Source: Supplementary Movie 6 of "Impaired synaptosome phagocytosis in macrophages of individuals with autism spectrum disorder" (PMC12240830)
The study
The authors grow macrophages from blood monocytes of adults with autism spectrum disorder (ASD) or typical development (TD), using GM-CSF or M-CSF to give two macrophage types. They add synaptosomes (synaptic material purified from neurons made from healthy-donor human iPS cells) and measure phagocytosis.

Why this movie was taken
It is one of eight example movies covering both macrophage types from one TD and one ASD donor. This one shows GM-CSF macrophages of donor ASD21. The single grey-scale panel is the Texas Red filter channel (label TxsR); there is no phase contrast here, so unlit cells may not be visible. Synaptosomes carry pHrodo Red, a pH-sensitive dye that binds proteins non-specifically and becomes brighter in acidic surroundings such as phagolysosomes. Imaging starts immediately after synaptosomes are added; one frame every 9 min for 90 min (11 frames), 20x objective, 37 °C. Scale bar 10 µm, lower left.

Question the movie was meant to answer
Does pHrodo Red signal change in these macrophages over 90 min with synaptosomes, and if so, where, when and by how much?

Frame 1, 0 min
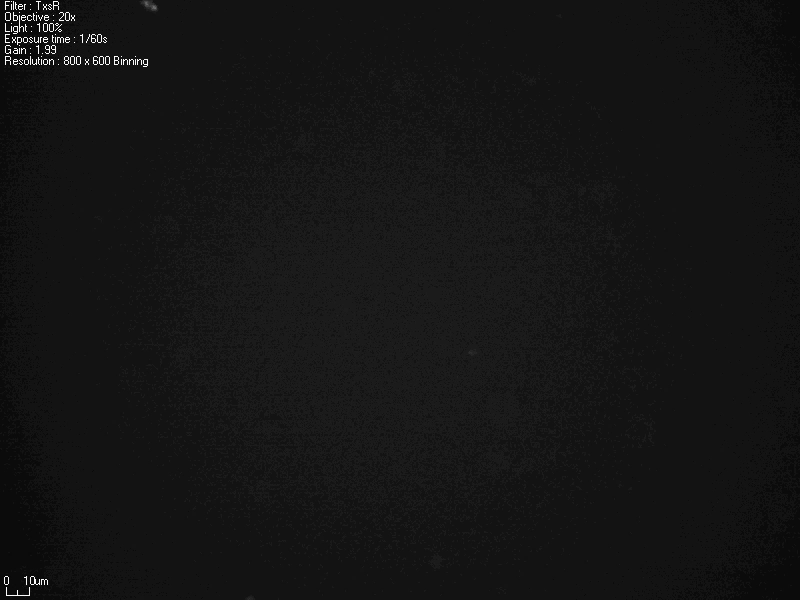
GM-CSF-differentiated macrophages from donor ASD21 have just been given synaptosomes, pinched-off synaptic fragments from human iPS-derived neurons, with pHrodo Red bound to their proteins. In macrophages generally, surface receptors bind such a particle, actin pushes membrane around it, and the sealed phagosome then fuses with endosomes and lysosomes while the V-ATPase pumps in protons, taking the lumen from near-neutral toward about pH 5 over minutes to tens of minutes. pHrodo Red brightens as that happens, so the experiment reads binding, engulfment and acidification as one combined output; synaptosomes that are only bound, or sit in a phagosome not yet acidified, should stay dim.

At this moment almost no cargo is in an acidic compartment: the field is nearly dark, which fits synaptosomes still in neutral medium or only starting to touch cells. The macrophages themselves cannot be made out, so their number and shape are unknown. A small brighter cluster at the field's edge and a few very faint specks are the exceptions. They are probably synaptosome clumps with residual neutral-pH fluorescence, autofluorescent material or very early uptake, and one frame cannot separate these. This near-dark state is the baseline for judging any later rise.

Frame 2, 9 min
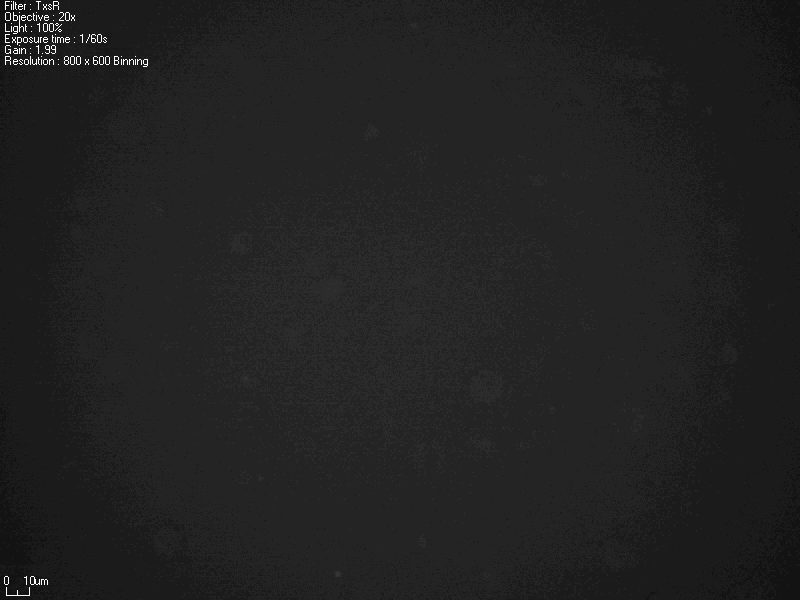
Strong acidification of cargo is still not evident after 9 min, though the first cell-associated pHrodo signal may be emerging. A few very faint, rounded patches roughly 10 µm or more across now stand just above background, one of them somewhat ring-like. In the paired phase-contrast recording of this field (Movie 5), a round macrophage about 17 µm across lies where the ring-like patch is, so at least that one is a cell. It could carry bound synaptosomes or a little cargo in early, mildly acidic phagosomes; autofluorescence would look similar. No bright puncta, as expected of mature phagolysosomes, have appeared.

The overall glow has risen smoothly across the field, including areas without patches, so it does not report uptake by individual cells. Dye or suspended synaptosomes in the medium, or a drift in illumination, are likelier sources. The brighter cluster seen at the edge at 0 min is gone, but the view moved by about 9 µm in this interval, enough to carry it out of frame, so its loss says nothing about engulfment.

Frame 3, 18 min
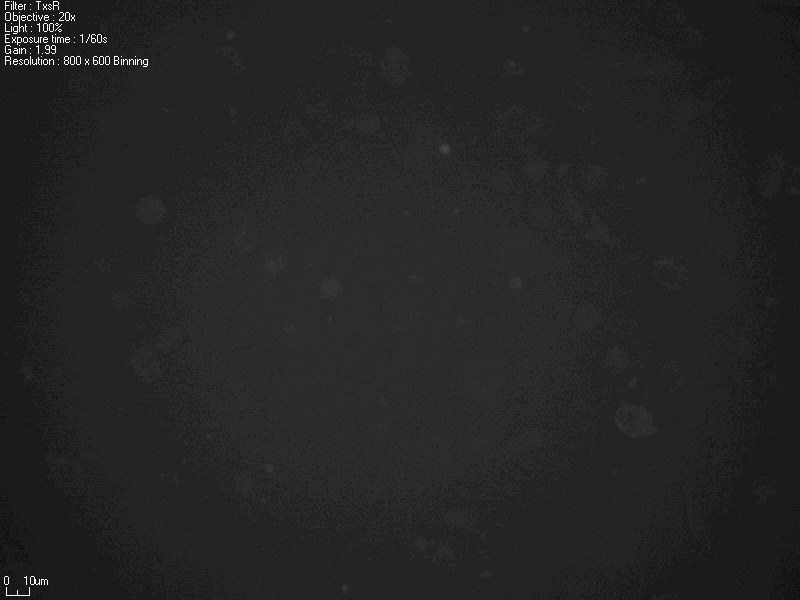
The first macrophage-associated pHrodo signal is probably building now, though weakly. More rounded patches, roughly 10 to 16 µm across, stand just above background than at 9 min, and two near the middle and one side lie where fainter patches were before. That persistence favours settled cells gathering synaptosomes, perhaps with some cargo in early, mildly acidic phagosomes. One patch has a brighter rim, which would fit cargo bound at the surface or in peripheral phagosomes, but out-of-focus light or autofluorescence could look the same.

The ring-like patch seen at 9 min has faded from its place, yet its macrophage has not left: the paired phase-contrast recording (Movie 5) shows a round cell there at 9 min and a flat, spread cell at 18 min. Spreading would thin the cell and dilute a weak signal, so the fading need not mean lost cargo. Strong acidification is still lacking. The one clearly brighter spot, about 4 µm wide, matches a small free particle in phase contrast with no visible cell around it, so it is more likely a synaptosome clump than a phagosome. The field-wide glow has risen again slightly, so part of the patches' gain is not uptake.

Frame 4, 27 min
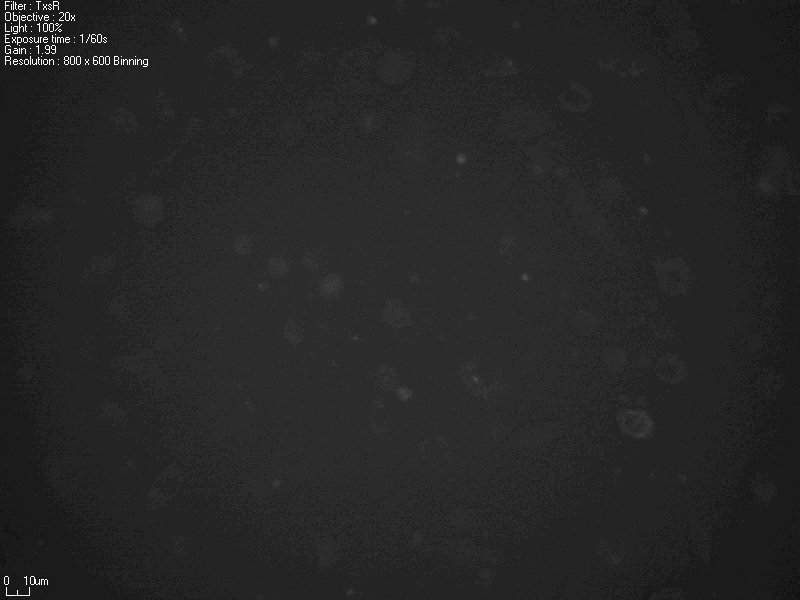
Macrophages are probably accumulating pHrodo-labelled synaptosomes now, though little of the cargo seems strongly acidified. The clearest evidence is a settled cell-sized object toward one side that has stayed in place since 18 min and brightened as a ring around a darker centre. A second ring-like object nearby has also persisted and become more distinct, and others of similar size, roughly 10 to 16 µm, have appeared. The background looks little changed, so general glow is a weaker explanation for this gain than before. The dark centre could be a nucleus that excludes phagosomes, with cargo in the surrounding cytoplasm; synaptosomes stuck to the cell surface, or defocus, could also give a ring.

A few more small spots are visible, one of them within a faint cell-sized patch, as an early acidifying phagosome might look. The brightest spot from 18 min, if it is the same one, has moved about 8 µm while nearby patches stayed put, which fits a free clump or cargo in a moving, unlit cell.

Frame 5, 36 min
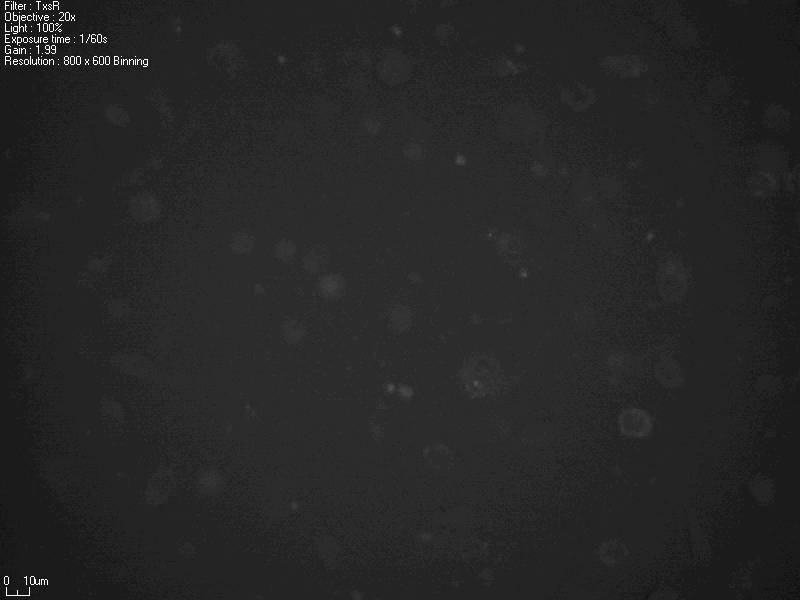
More macrophages are probably carrying pHrodo-labelled synaptosomes, but the signal is still weak and uneven, so most cargo is likely surface-bound or in mildly acidic phagosomes. The clearest gain is in the faint patch that held a small spot at 27 min. It now appears as a grainy, cell-sized ring about 18 µm across, and the spot remains inside its outline. That fits a macrophage with one more acidified phagosome and dimmer cargo around an unlabelled nucleus. A partial ring nearby has become more complete, and the settled bright ring is now rounder and more even. Two other rings toward the same side have lost their sharp rims because their centres filled in, without becoming dimmer overall, as changes in cell shape, cargo position or focus could produce.

A second compact spot has appeared beside a persistent one, where a diffuse patch lay before. Cargo may have gathered into an acidifying compartment, but a clump could also have arrived. The persistent spot, and the small spot that moved about 8 µm before 27 min and has stayed put since, match small particles outside any visible cell in the paired phase-contrast recording (Movie 5). They are therefore probably synaptosome clumps that have settled, and show that compact brightness alone does not prove uptake.

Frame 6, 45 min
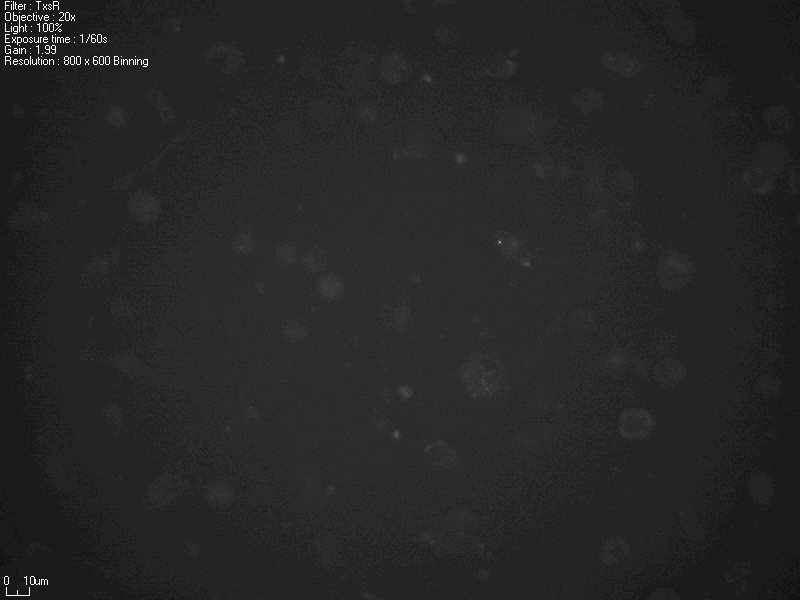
Cargo in a few macrophages is probably acidifying, while the field as a whole has gained little signal. Two small spots that flanked a faint patch at 36 min now sit at opposite ends of one elongated, cell-sized outline, and their separation has shrunk from about 22 to 15 µm. One has become a sharp, brighter point, as expected if a phagosome were acidifying, though better focus could also sharpen it. The other was already lit at 27 min, when it lay apart from the cell's faint patch, and has moved about 6 µm to the cell's margin since then. It may be a synaptosome clump being captured and drawn in, although cargo carried inward along microtubules, or a cell changing shape, would also shorten the distance.

The grainy macrophage now shows several fine grains rather than one dominant spot, which fits cargo spread among many small, weakly acidic phagosomes. Other cells changed shape, including an oval one that became more compact, so they are probably motile. The settled bright ring has dimmed, so its early signal is not building up.

The second compact spot noted at 36 min is gone from its place and a similar one lies about 20 µm away, so it was more likely a mobile clump than cargo gathering in a compartment.

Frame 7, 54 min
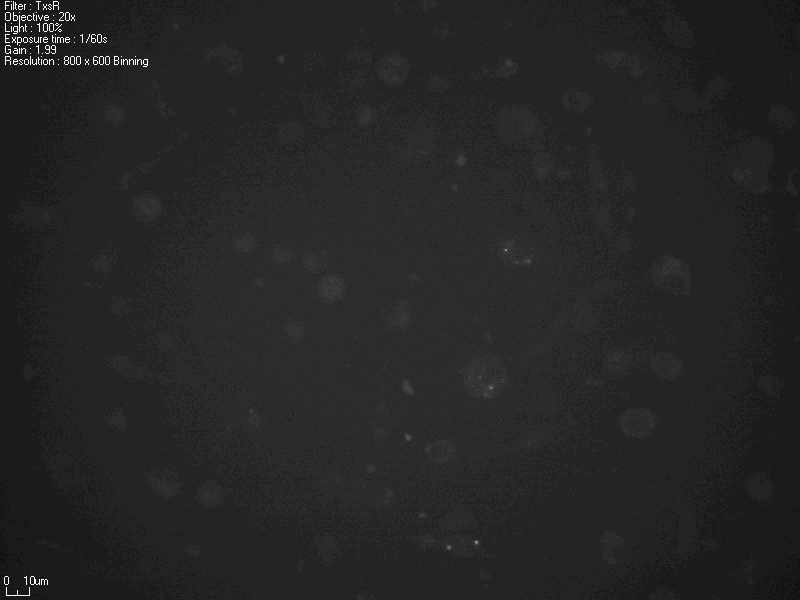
Cargo is probably becoming strongly acidified in a few macrophages, while most others stay dim. The grainy macrophage has kept its place and outline, but several of its fine grains are now distinct, brighter puncta, mainly on one side. That fits individual phagosomes fusing with lysosomes and acidifying at different rates; fusion of small phagosomes or better focus could add to it. The background has barely changed, so general glow does not explain the gain.

In the mid-field cell with converging spots, the sharp point persists, a third, dimmer spot has appeared near the opposite end, and the two original spots are now about 11 µm apart. This supports cargo held within one cell that is contracting or carrying phagosomes inward. Two new sharp points, about 12 µm apart, lie in a faint cell-sized patch near the lower edge. The paired phase-contrast recording (Movie 5) shows an elongated macrophage under both points that was already there before they lit up. Newly acidified cargo inside it is therefore likelier than arriving free clumps, though clumps on its surface remain possible.

The settled ring has dimmed again, to about two thirds of its level at 36 min, so its early signal is being lost rather than maturing into bright puncta. One larger cell now shows a darker, off-centre area, possibly its nucleus or a vacuole.

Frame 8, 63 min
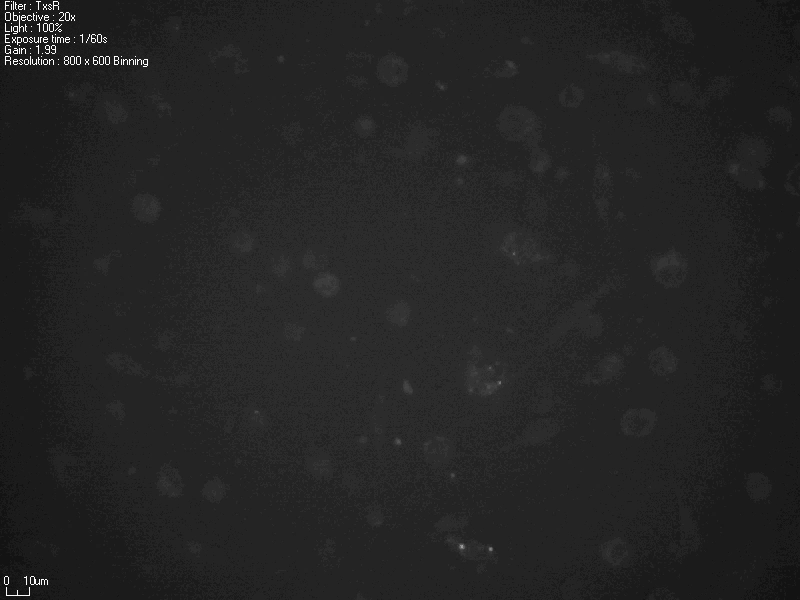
Cargo probably remains acidified in a few macrophages and is being rearranged as those cells move, with little sign of wider acidification. Near the lower edge, the two sharp points have shifted about 5 to 6 µm in the same direction while staying roughly 12 µm apart, and a faint elongated outline now joins them. This favours two acidic phagosomes carried by one moving cell over independently arriving clumps. The previously dimmer point is now the brighter, which fits unequal acidification, though focus could contribute.

The grainy macrophage has lost its even round outline, and its puncta now lie farther apart and nearer its margin, as expected if phagosomes were moving or the cell were changing shape.

The supposedly shortening cell is now a broader, grainy patch about 18 µm across with a weaker sharp point, so the earlier inward shift was not sustained contraction. Spreading or defocus could explain this. Most other cells remain dim against a nearly unchanged background, so strong signal is still confined to a few cells.

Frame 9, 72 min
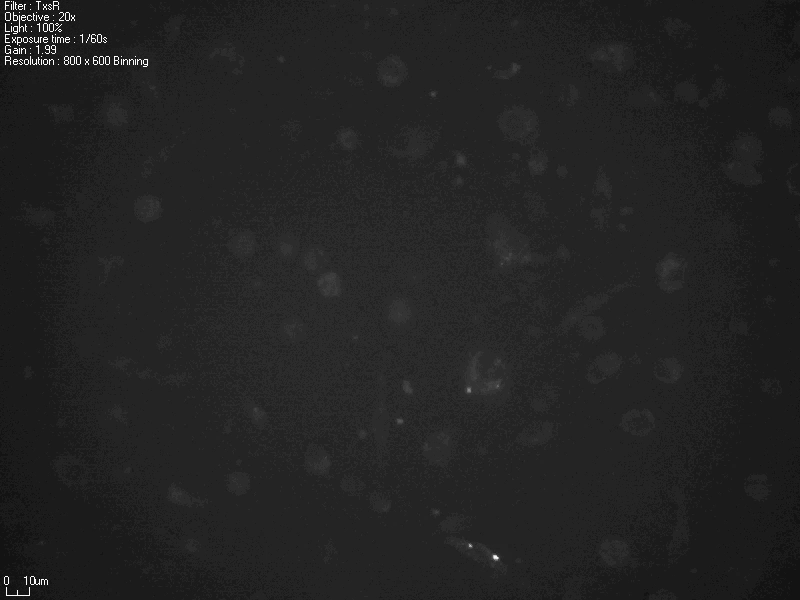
A few macrophages probably continue acidifying cargo while most stay dim. The strongest case is the moving cell near the lower edge: both sharp points shifted about 4 µm, stayed roughly 12 µm apart, and lie within a clearer, turned, elongated outline. This further supports two acidic phagosomes inside one motile macrophage. The leading point, the one farther from mid-field, is now clearly the brightest spot. Because the brighter of the pair has switched again, depth within the cell may contribute, and their relative brightness is not a reliable guide to which phagosome is more acidic.

In the grainy macrophage, a dim grain at one margin has brightened almost in place, while two sharper puncta faded. Its signal now forms a U around a dark area, probably cytoplasm packed with small phagosomes around a nucleus or vacuole. Cargo acidification and phagosome movement could both contribute. A field-wide focus change is unlikely, because settled clumps outside cells kept nearly the same brightness.

One broad dim patch has resolved into a slender cell and a round one. The paired phase-contrast recording (Movie 5) shows that these were two separate cells all along, the slender one sliding past the round one, and neither gained puncta. Migration alone is therefore not accompanied by strong signal here.

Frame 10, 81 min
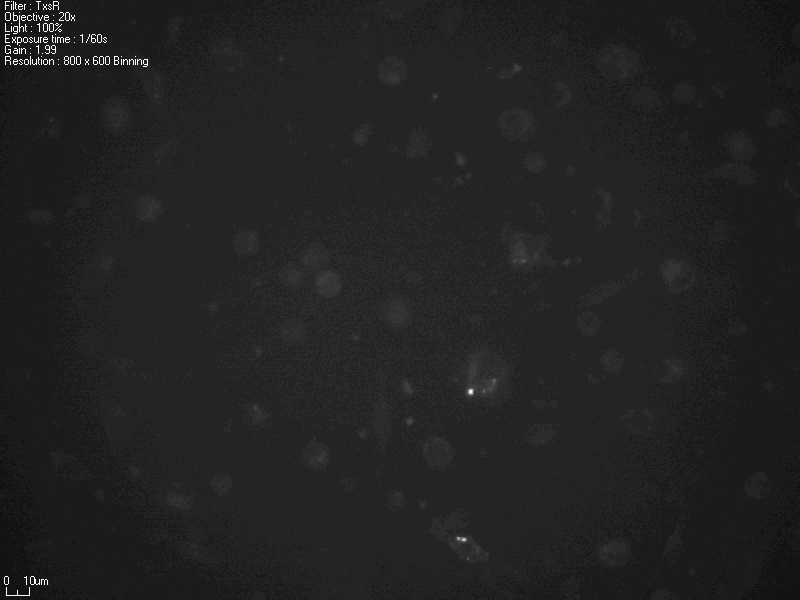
The few macrophages with acidified cargo are probably still acidifying and repositioning it, while most remain dim. In the moving cell near the lower edge, two bright points now sit only about 2 to 3 µm apart instead of 12, inside a broader, clearer outline. If these are the same two phagosomes, the leading one travelled about 16 µm back to join the other, as when maturing phagosomes gather near the nucleus along microtubules. Alternatively, it faded or left focus while the trailing one split.

In the grainy macrophage, the marginal punctum that brightened at 72 min has held its place and is now about 2.5 times brighter above background, while the rest of the U gained much less. In other macrophages a single phagosome acidifies at about 0.3 pH unit per minute on average [PMC9512794], so most of its pH drop would fit within one frame interval. A rise sustained over two intervals could be a slow phagosome, but also merging phagosomes or added cargo.

The mid-field cell that held the converging spots earlier now shows two clear grains at its base. A row of faint spots reaches about 20 µm to one side, probably clumps outside the cell, since the paired phase-contrast recording (Movie 5) shows no clear process there. The background has fallen slightly, so these gains are local.

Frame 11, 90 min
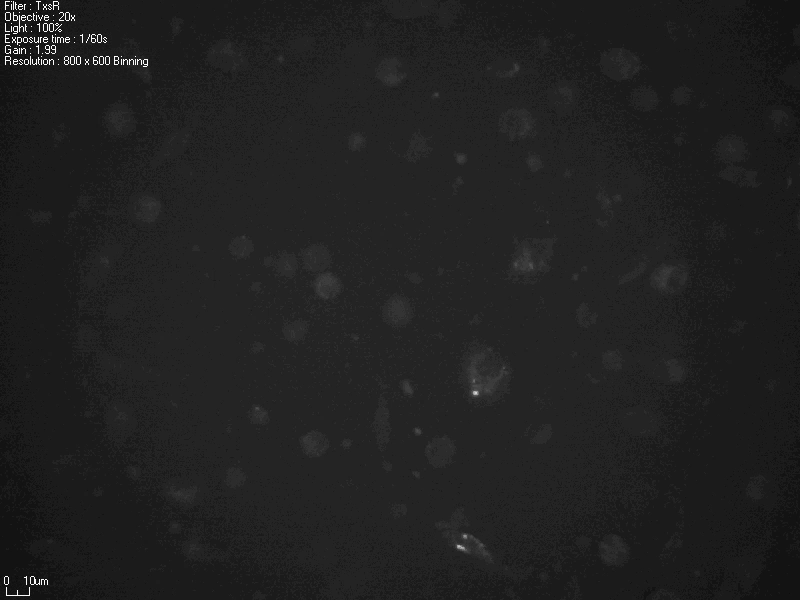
Acidified cargo is still concentrated in about three macrophages at 90 min and is being redistributed within them. In the moving cell near the lower edge, the close pair is replaced by an elongated bright spot and another about 5 µm away, with dimmer grains along a slender outline around a dark centre. This suggests several acidic phagosomes in cytoplasm around a nucleus or vacuole, so the two-phagosome reading at 72 min was probably too simple, and the gathering at 81 min did not last.

The grainy macrophage keeps its bright punctum, shifted about 2 µm and now about a fifth dimmer, while grains on the other arm of the U fade; acidification there may have levelled off, or the cargo moved in depth. The mid-field cell keeps its two bright grains. The two spots beside it persist but have shifted about 7 µm away from where they lay, which fits loose clumps rather than a retracted process. A slender cell left of centre carries one weaker punctum that has brightened slowly since about 54 min.

Most cells remain dim against a background that has fallen by about a sixth since its peak at 36 min, and the once-bright settled ring is nearly lost. Over 90 min, pHrodo signal rose late, locally and unequally, strongly in only a few cells; weak uptake elsewhere cannot be separated from autofluorescence.

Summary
Macrophages bind synaptosomes, enclose them in actin-driven phagosomes and acidify these by fusion with lysosomes and proton pumping; pHrodo Red brightens as pH falls. This is known from other work; the movie shows only the combined output. At 0 min almost no cargo was acidic. By 27 min faint, cell-sized rings and patches had appeared, but a field-wide glow had risen too, so early uptake is only probable. The paired phase-contrast recording (Movie 5) shows that one round macrophage spread flat between 9 and 18 min and then became the grainy cell. At 45 min a sharp point lay in another cell near mid-field. From 54 min distinct puncta, probably acidified phagosomes, appeared in the grainy macrophage and in an elongated, moving cell near the lower edge, which held the brightest point at 72 min. By 90 min puncta had rearranged within these cells. Several dozen other cells stayed dim, and an early bright ring faded after 36 min. Several compact spots were clumps outside cells.

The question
Yes, signal rises, but strongly in only about three macrophages. Faintly lit, cell-sized objects increase from about 2 at 9 min to 26 at 27 min and about 40 from 54 min on. Peak signal above local background, in uncalibrated display levels out of 255, grows in the grainy cell from about 27 at 27 min to 55 at 54 min and 194 at 81 min, then 152 at 90 min. In the lower cell it jumps from about 15 at 45 min to 89 at 54 min, peaks near 199 at 72 min and is 132 at 90 min. The mid-field cell peaks near 72 at 45 min. Most other cells gain only a few levels. The background rises until 36 min and then falls by about a sixth, while settled clumps stay nearly constant from 27 min, so neither glow nor field-wide focus explains the puncta. A TD19 GM-CSF movie (Movie 2) has a similar background course, which points to medium or set-up rather than cells. Without a synaptosome-free control or an acidification inhibitor, weak uptake remains uncertain. One movie cannot compare ASD with TD.

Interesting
1. Strong signal is confined to a few cells. Macrophages may differ in receptors, maturation or viability, or may have met synaptosomes unequally. The unevenness is clear; its cause is unknown. Counting all cells with a membrane dye and viability stain, then staining phagocytic receptors, would test this.

2. Puncta within one macrophage behave differently. In the grainy cell, one marginal punctum brightened from 63 to 81 min and then dimmed, while others faded. Elsewhere, faster-moving phagosomes acidify sooner, and a phagosome acidifies at about 0.3 pH unit per minute on average [PMC9512794], so a rise over two 9-min intervals may also mean merging phagosomes or added cargo. Confidence is moderate. Confocal stacks with a lysosomal marker and a pH-insensitive cargo dye, with and without bafilomycin, would separate acidification from cargo amount.

3. The three brightest cells are flattened or elongated in phase contrast, whereas the round, refractile cells stay dim. Spreading may give more membrane for capture, or both may mark healthier cells. Movement alone is not enough: a slender migrating cell stayed dim. Confidence is low with so few cells. Scoring spreading, motility and later signal in many tracked cells would show which comes first.

